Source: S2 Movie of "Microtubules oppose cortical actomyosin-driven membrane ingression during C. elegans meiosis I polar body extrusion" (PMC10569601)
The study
The authors film live C. elegans oocytes with a spinning disk confocal microscope and test what the kinetochore proteins KNL-1, BUB-1 and CLS-2 (a CLASP family microtubule regulator), and microtubules, do during meiosis I.

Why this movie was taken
To compare these proteins two at a time in the same oocyte during meiosis I. Oocytes were dissected out of the worm (ex utero); no knockdown or drug is mentioned. Three columns, one oocyte each: RFP::KNL-1 with GFP::BUB-1 (BUB-1::GFP in the text), RFP::KNL-1 with GFP::CLS-2, RFP::BUB-1 with GFP::CLS-2. Rows: RFP fusion (magenta), GFP fusion (cyan), merge. The text also mentions mCherry::H2B for chromosomes; whether it is present here is unclear. Frames merge projections of five surface-most and five internal planes (1 µm steps). The spindle is at the left, anterior end. The methods give 10 s intervals for ex utero imaging; no clock or scale bar is visible. Some columns are black in the last frame, probably because those recordings are shorter.

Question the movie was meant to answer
Where is each protein in the oocyte over time, and how do the distributions within each pair compare?

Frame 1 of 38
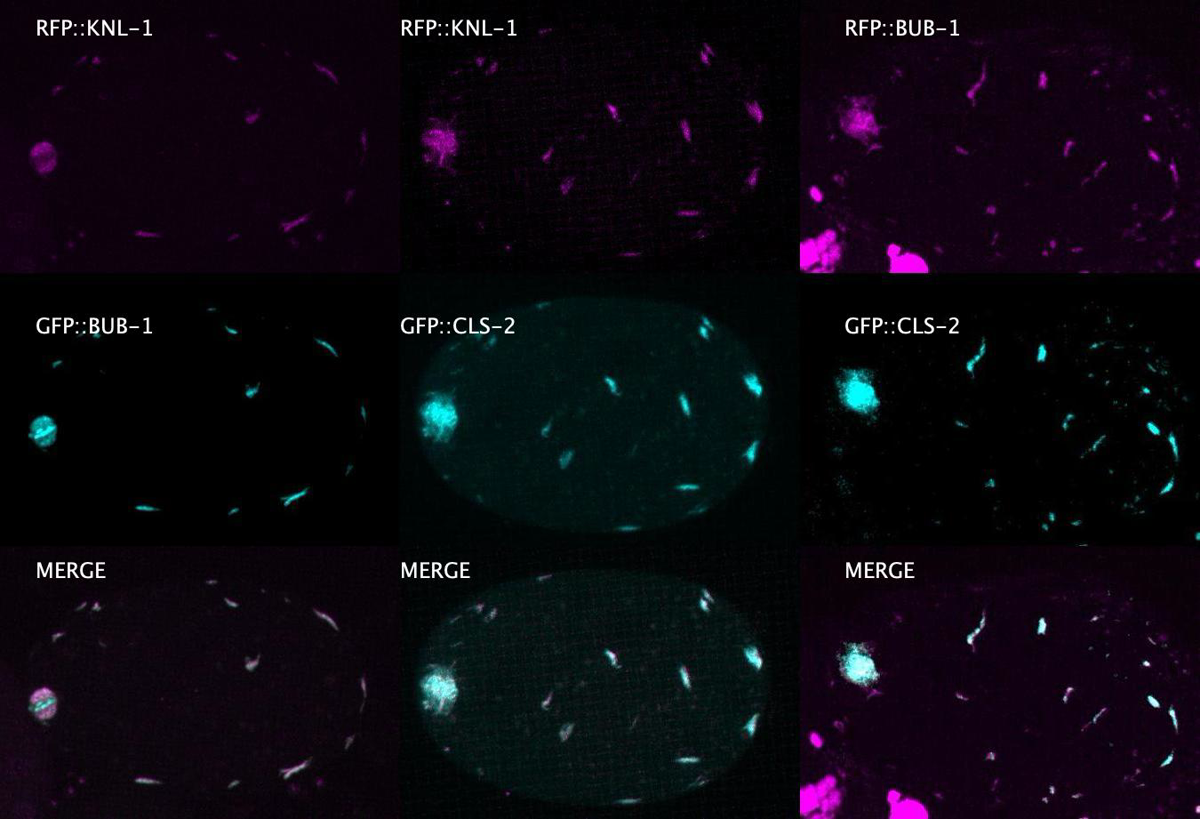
Each panel shows a *C. elegans* oocyte in meiosis I, when homologous chromosomes separate on a small spindle without centrosomes and one set is later discarded in a polar body. In this species, kinetochore proteins coat each of the six bivalents in cup-like layers. KNL-1 is the scaffold that recruits BUB-1, and BUB-1 in turn brings in HCP-1/2 and the microtubule stabiliser CLS-2. The same proteins also assemble into rod-like linear elements away from the chromosomes. The pairwise tags test whether these proteins share the same structures and whether they arrive and leave together.

All three oocytes have already built both assemblies. The anterior spindle region is strongly labelled, and rods are scattered across the rest of the oocyte, many at or near the cortex. Each pair largely coincides on these rods, so KNL-1, BUB-1 and CLS-2 probably belong to one shared assembly, although their relative amounts vary. CLS-2 also has a diffuse cytoplasmic pool, clearest in the middle oocyte.

The oocytes may differ in stage. In the left one the spindle region is compact, and BUB-1 forms a band across it that KNL-1 lacks, consistent with BUB-1 between aligned homologs. The other two have broader, fuzzier spindles, perhaps still assembling. Without a clear chromosome marker, this staging is tentative.

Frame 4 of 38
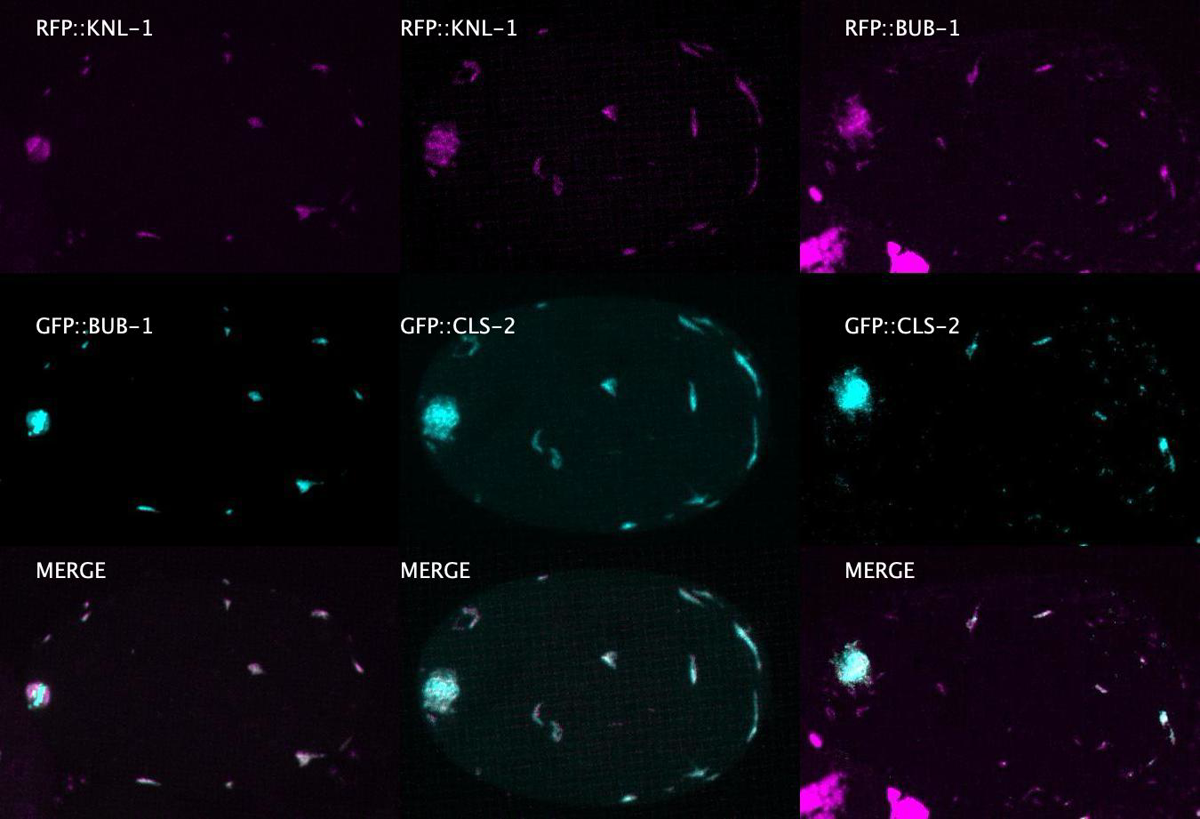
In the left oocyte, the spindle is probably rotating end-on to the anterior cortex, as *C. elegans* spindles do around anaphase onset so that one chromosome set faces the polar-body site. The BUB-1 band at first lies at a steep angle to that cortex and barely turns, then swings by about 35° in the last step to lie nearly parallel to it. KNL-1 stays on both sides, as expected for BUB-1 between homologs capped by KNL-1 cups. This strengthens the late-metaphase reading. The other two spindles stay broad, with no clear change of stage.

The rods are pliable rather than fixed. Several shorten or compact in the left oocyte, whereas in the middle one posterior rods stretch and bend along the cortex, KNL-1 and CLS-2 changing shape together. Flow could deform them, but in other work rods stay nearly still while the endoplasmic reticulum streams past (PMC13245919), so growth, fusion or local pulling is also possible.

In the right oocyte, the rods already lose much signal while the spindle keeps its own: rod BUB-1 falls by about a third and CLS-2 by nearly two thirds, and one mid-cell rod keeps faint BUB-1 after CLS-2 becomes hard to detect. CLS-2 may leave first, but movement out of the projected planes or display threshold could contribute.

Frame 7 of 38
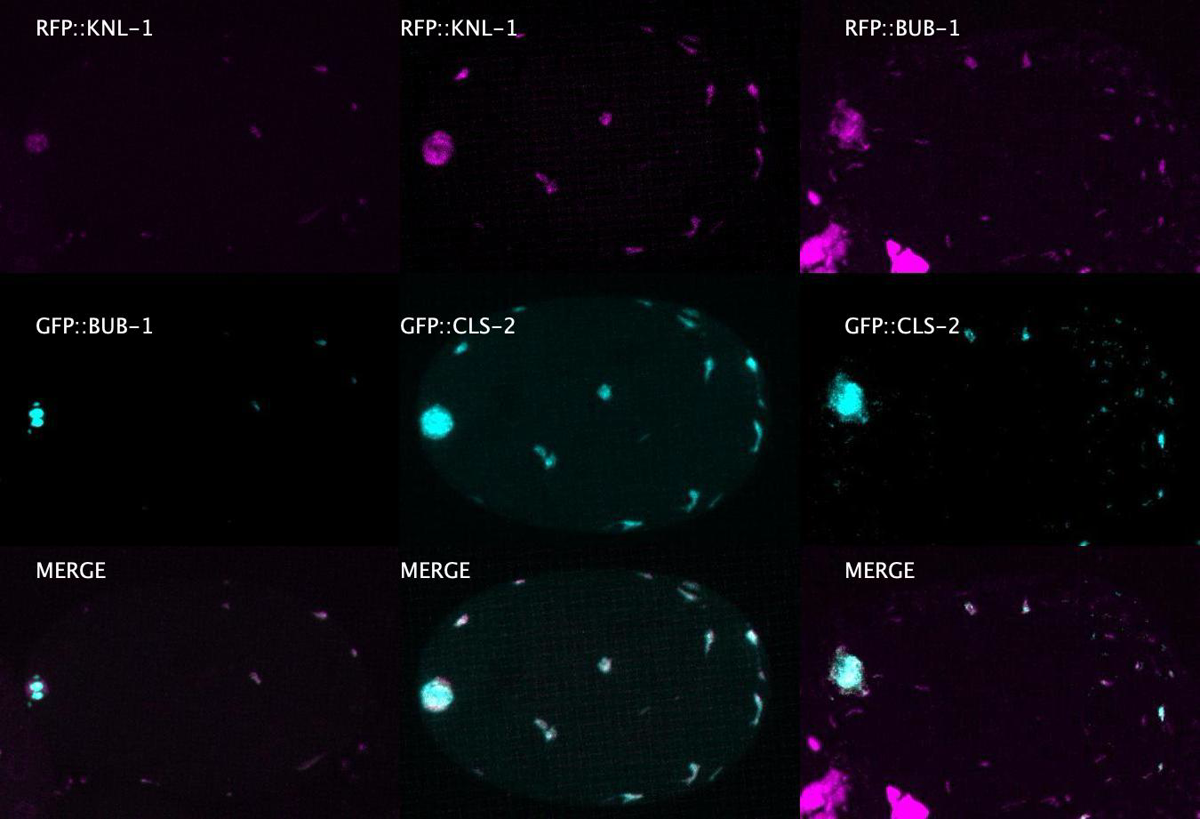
The left oocyte is probably entering anaphase I, and its rods are losing their proteins. BUB-1 on the rods thins gradually, then falls sharply in the last step, leaving faint traces while KNL-1 still marks several of them. BUB-1 may therefore leave before KNL-1, although the two display thresholds differ. BUB-1 stays bright on the spindle, so bleaching alone cannot explain its loss from the rods; removal is selective by location, perhaps through changing cell-cycle phosphorylation. The remaining spindle BUB-1 condenses into two main foci lined up parallel to the anterior cortex within a dimming KNL-1 shell, consistent with completed rotation and with BUB-1 leaving the kinetochore cups while staying between homologs, as described in other work (PMC6679583). Homolog separation is not resolved.

The middle oocyte lags: its spindle tightens into a rounder body with CLS-2 filling the interior and KNL-1 stronger toward the rim, probably as it matures toward metaphase. Its rods shorten, bend and clump, and the long posterior one breaks into pieces, yet both proteins stay on them. So compaction can precede protein loss.

The right oocyte's spindle becomes slightly more compact. BUB-1 and CLS-2 still share several cortical rods, but the rods keep thinning, each protein falling by roughly 40% while the spindle pool holds. Some rods may simply have drifted out of the projected planes.

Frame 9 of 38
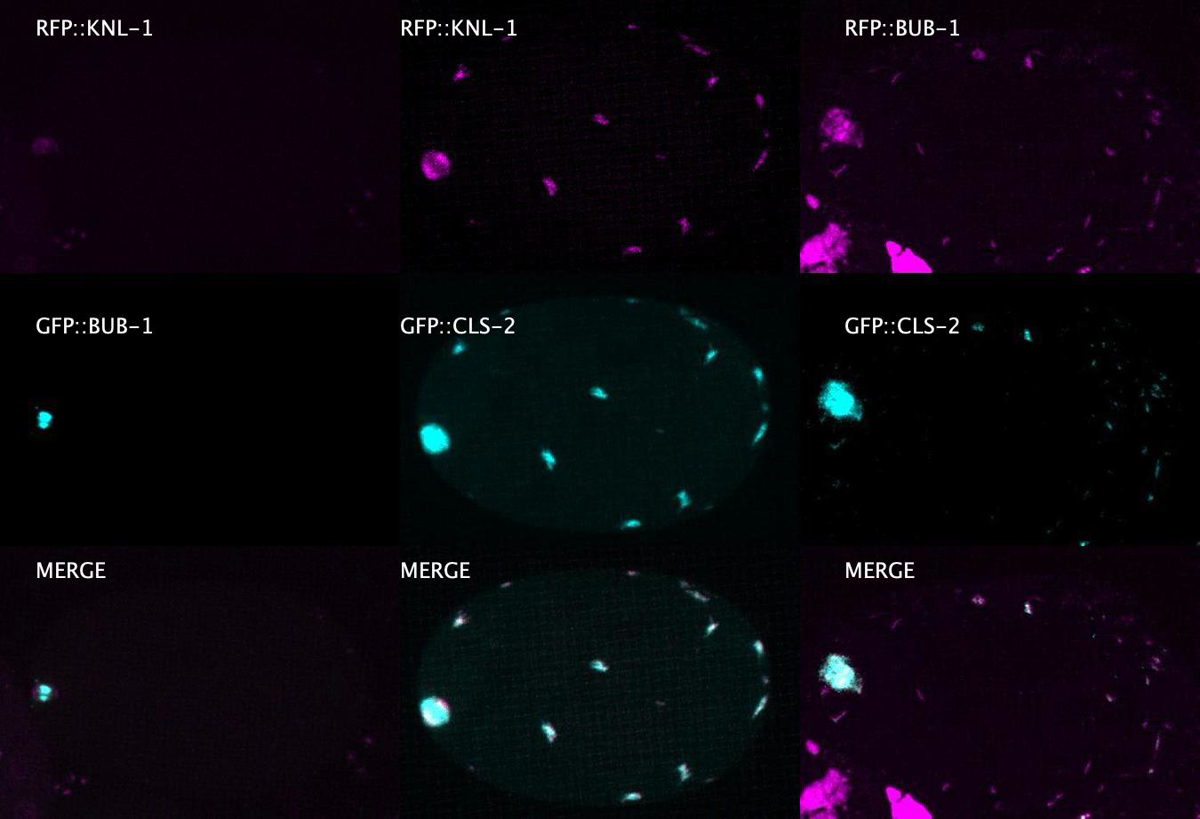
The left oocyte is now clearing KNL-1 from its rods, shortly after BUB-1. BUB-1 has dropped out of sight on the rods, and the KNL-1 that outlasted it fades within two frames to a few faint specks. This supports a sequential disassembly in which BUB-1 leaves before its scaffold, perhaps as anaphase phosphatases reverse the phosphorylation that docks BUB-1 on KNL-1, although KNL-1's dimness makes the exact lag uncertain. Spindle BUB-1 also begins to decline: its two foci shrink and draw together inside a dim but still present KNL-1 shell. The spindle pool therefore persists longer than the rod pool but is not permanent.

The middle oocyte is still earlier. Its rods keep KNL-1 and CLS-2 together while shortening further, and its CLS-2-filled spindle shifts along the anterior cortex and becomes slightly oval, probably as it shortens and turns before anaphase.

In the right oocyte, a bright posterior rod loses much of its CLS-2 signal, but many rods remain and movement out of the planes could explain it; spindle stage is unchanged.

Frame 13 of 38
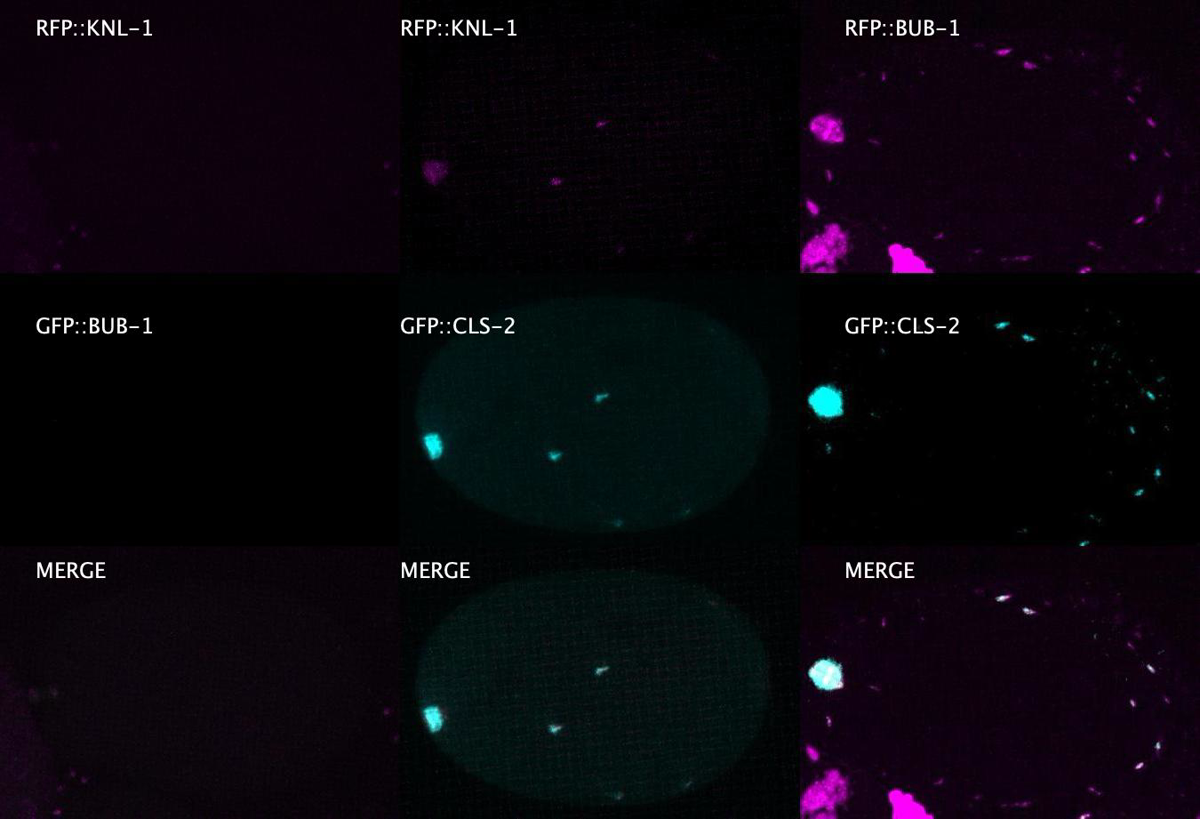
The left oocyte is probably separating its homologs. The dimming KNL-1 shell splits into two faint patches on either side of the remaining BUB-1, one toward the anterior cortex and one inward, and they move slightly further apart. Spindle BUB-1 between them falls steadily from two foci to below detection, completing the delayed loss after its rods. This geometry fits KNL-1 riding on the two departing chromosome sets while BUB-1 stays between them.

The middle oocyte is now dismantling its rods as the left one did earlier, probably as it enters anaphase I. KNL-1 and CLS-2 fade together as the rods shrink, and most cortical rods are nearly gone by the end, while two interior ones persist. The final step is the steepest. Spindle KNL-1 also dims, but CLS-2 stays bright and narrows into a block alongside the anterior cortex. This selective retention fits CLS-2 acting on spindle microtubules; other work places it between separating homologs (PMC5684144).

The right oocyte remains earlier: its spindle rounds up and moves toward the anterior cortex. The fall in its rod signal has paused, and several rods become shorter and brighter in both BUB-1 and CLS-2. Full rod disassembly has therefore probably not begun there, and the earlier loss may have been consolidation or drift out of view.

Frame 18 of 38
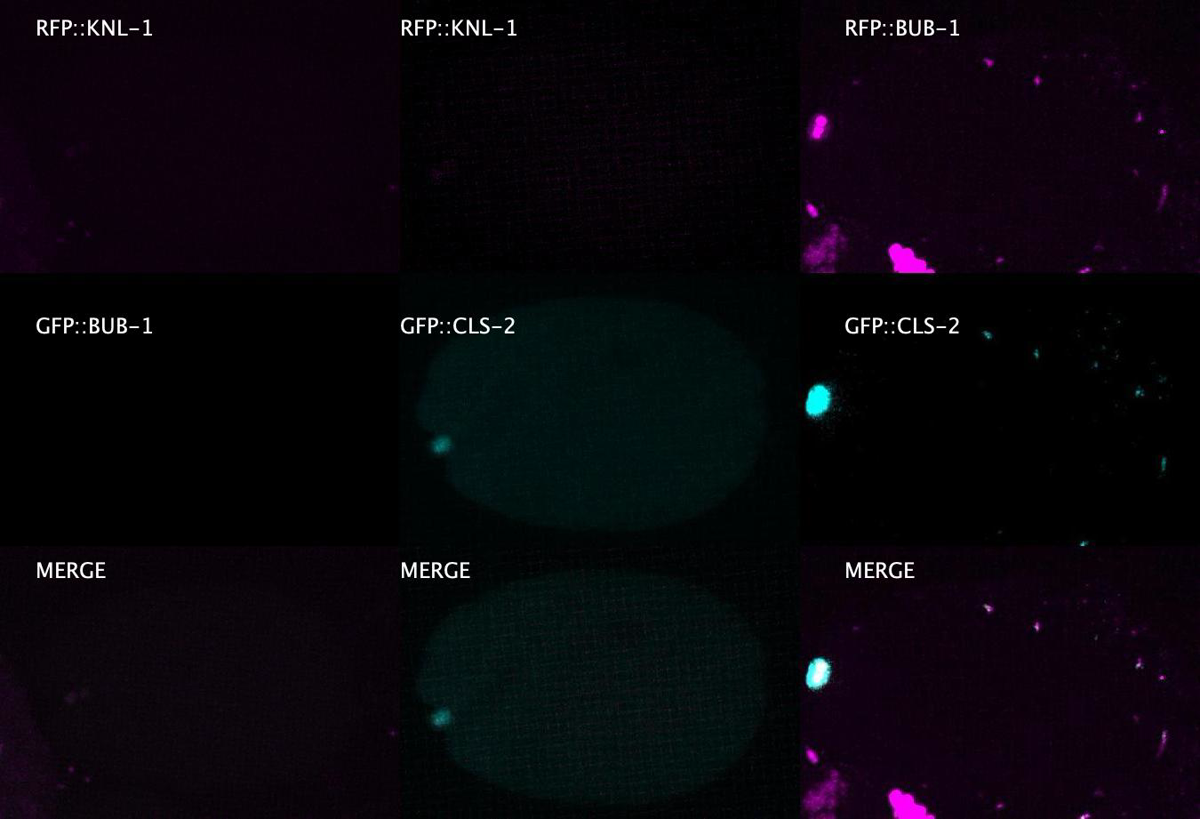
The middle oocyte is probably completing anaphase I and starting polar body extrusion. Its last two rods lose KNL-1 and CLS-2 almost completely in one step, so the final release is abrupt and shared within this sampling. Spindle KNL-1 fades nearly to background and ends as two faint patches toward the outer and inner ends of the CLS-2 signal, probably on the two separating sets. CLS-2 shrinks more slowly into a small, dimming spot between them, consistent with a shortening central spindle. The anterior cortex begins to fold inward beside this spot and deepens over the last three frames, as expected from actomyosin contraction around the extrusion site, though no polar body is resolved.

The right oocyte now appears to be rotating its spindle and starting its final rod disassembly. BUB-1 changes from a lobed rosette to a narrow bar parallel to the anterior cortex within a broader CLS-2 oval, suggesting an end-on array of bivalents turning into side view. Spindle BUB-1 also falls by nearly half, so loss from kinetochore cups, leaving the pool between homologs, may sharpen the bar. Its earlier broad "assembling" spindle may have been partly a matter of viewing angle. BUB-1 and CLS-2 decline together on most rods, while one posterior rod stretches before fading.

The left oocyte has no rods and no detectable BUB-1, but traces of KNL-1 remain at two nearby anterior sites, probably both chromosome sets.

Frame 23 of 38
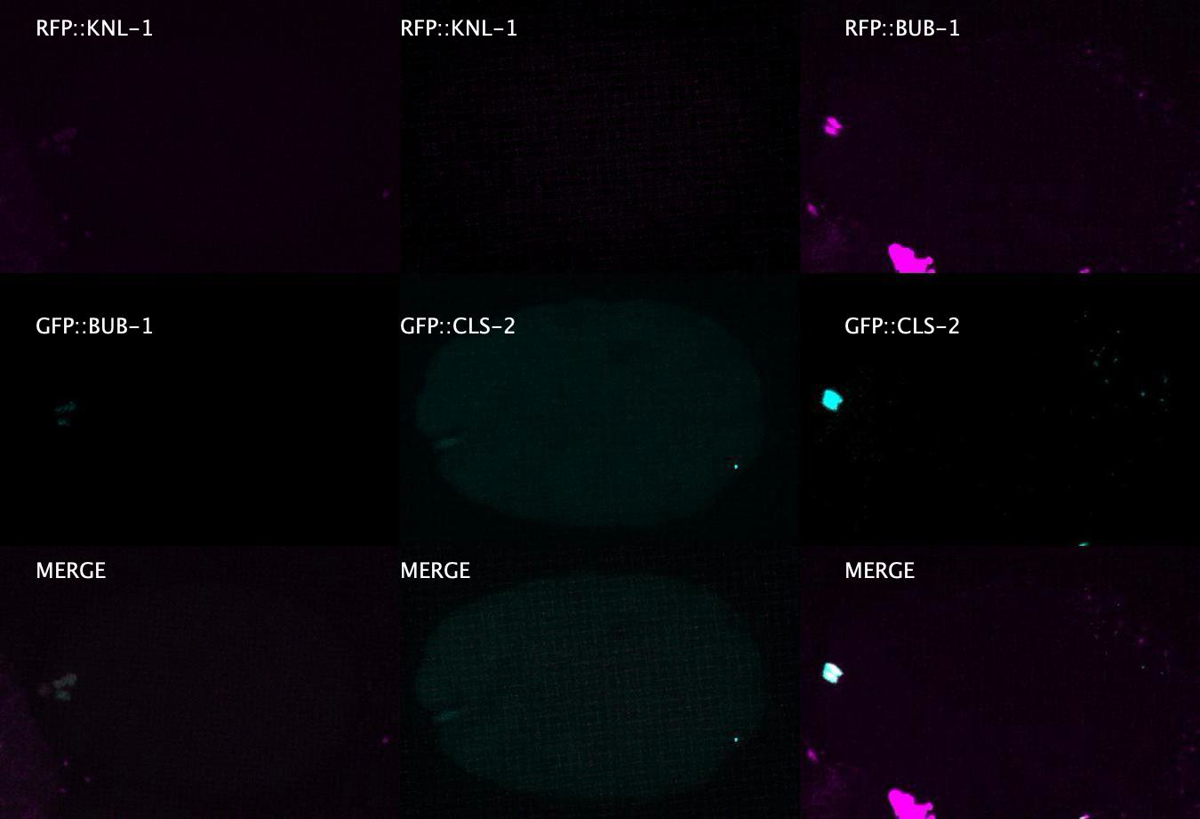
The left oocyte is probably rebuilding kinetochores for meiosis II, mainly on the chromosomes it keeps. KNL-1 strengthens at two nearby anterior sites, an outer spot next to the cortex and an inner group, and BUB-1 then appears and climbs only at the inner one. The outer spot is probably the polar-body set, so KNL-1 can be present there without detectable BUB-1. KNL-1 is seen first, matching scaffold-first loading, although the two detection thresholds differ. No rods reappear yet, so chromosomes seem to recruit these proteins before the cytoplasm does.

In the middle oocyte, the extrusion ring is probably squeezing the central spindle. The CLS-2 spot dims and thins into a streak pointing inward from the deeply indented anterior cortex, with a trace of KNL-1 at its outer end, consistent with bundled microtubules narrowing between two chromosome sets. The posterior cortex also becomes shallowly scalloped, most clearly around frame 21. Furrowing across the whole cortex accompanies polar body extrusion in other oocytes (PMC7571700). A CLS-2 speck at the posterior cortex appears only at the end, too late to call a new rod.

The right oocyte is probably entering anaphase I. Its rods lose BUB-1 and CLS-2 down to faint specks, while spindle BUB-1 reshapes from a bar into two close, inward-elongating foci. CLS-2 contracts around them, mainly along the cortex, and stays bright, repeating the delayed spindle release seen in the other oocytes.

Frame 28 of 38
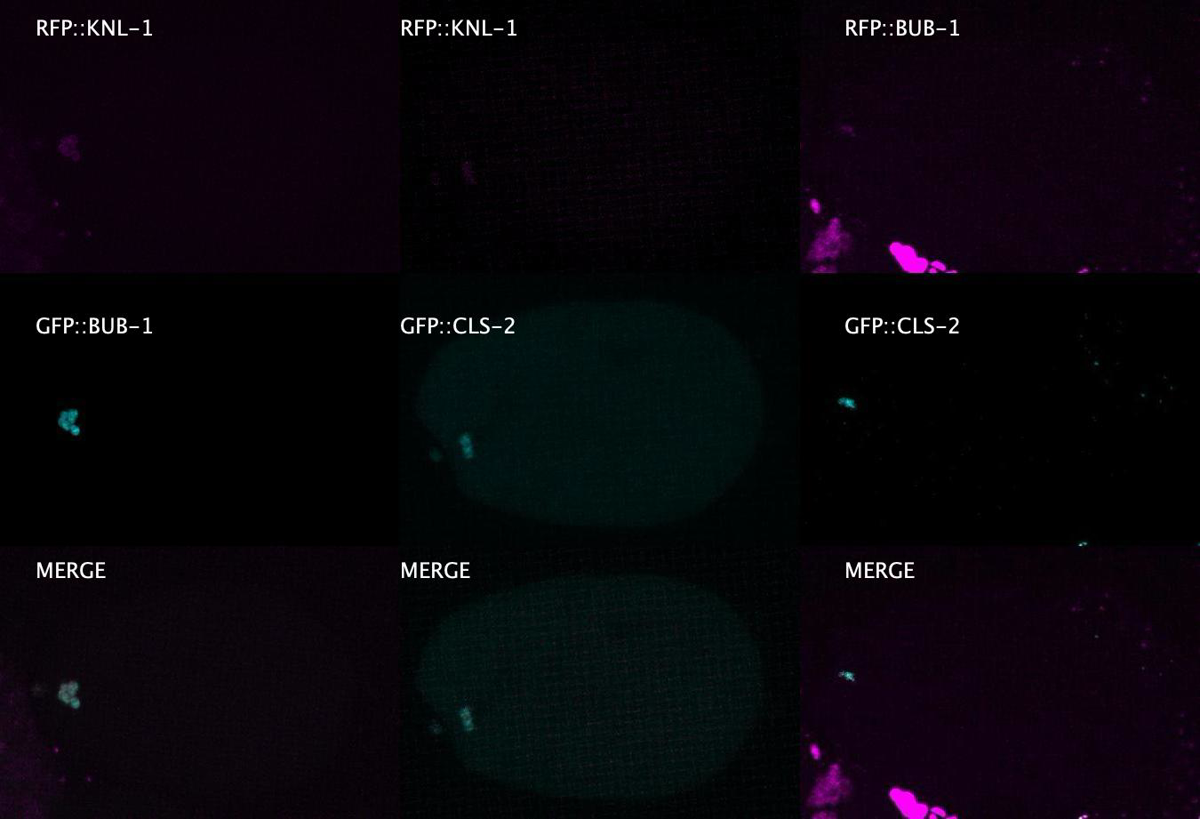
The left and middle oocytes are probably reloading kinetochores for meiosis II, while the right one is still completing anaphase I. In the left oocyte, KNL-1 strengthens modestly and BUB-1 climbs steadily until it outlines a tight, multi-lobed cluster, presumably the retained chromosomes drawing together. The outer, polar-body-side spot keeps faint KNL-1 but gains no clear BUB-1.

In the middle oocyte, the CLS-2 streak gives way midway to two separate signals: an inner one that grows into a lobed bar and a faint outer one. By the end the outer signal lies outside the outline of the oocyte cytoplasm, so the first polar body has probably been extruded, and the posterior cortex has smoothed again. Faint KNL-1 appears at both sites, so CLS-2 has probably shifted from central spindle to kinetochores, with more loading on the retained set. The order of KNL-1 and CLS-2 loading is unresolved. The posterior CLS-2 speck vanishes at once, so it was not a new rod; neither oocyte has rebuilt rods.

In the right oocyte, the two BUB-1 foci fade almost completely while CLS-2 shrinks to a dimmer streak, consistent with CLS-2 remaining on central-spindle microtubules after BUB-1 departs.

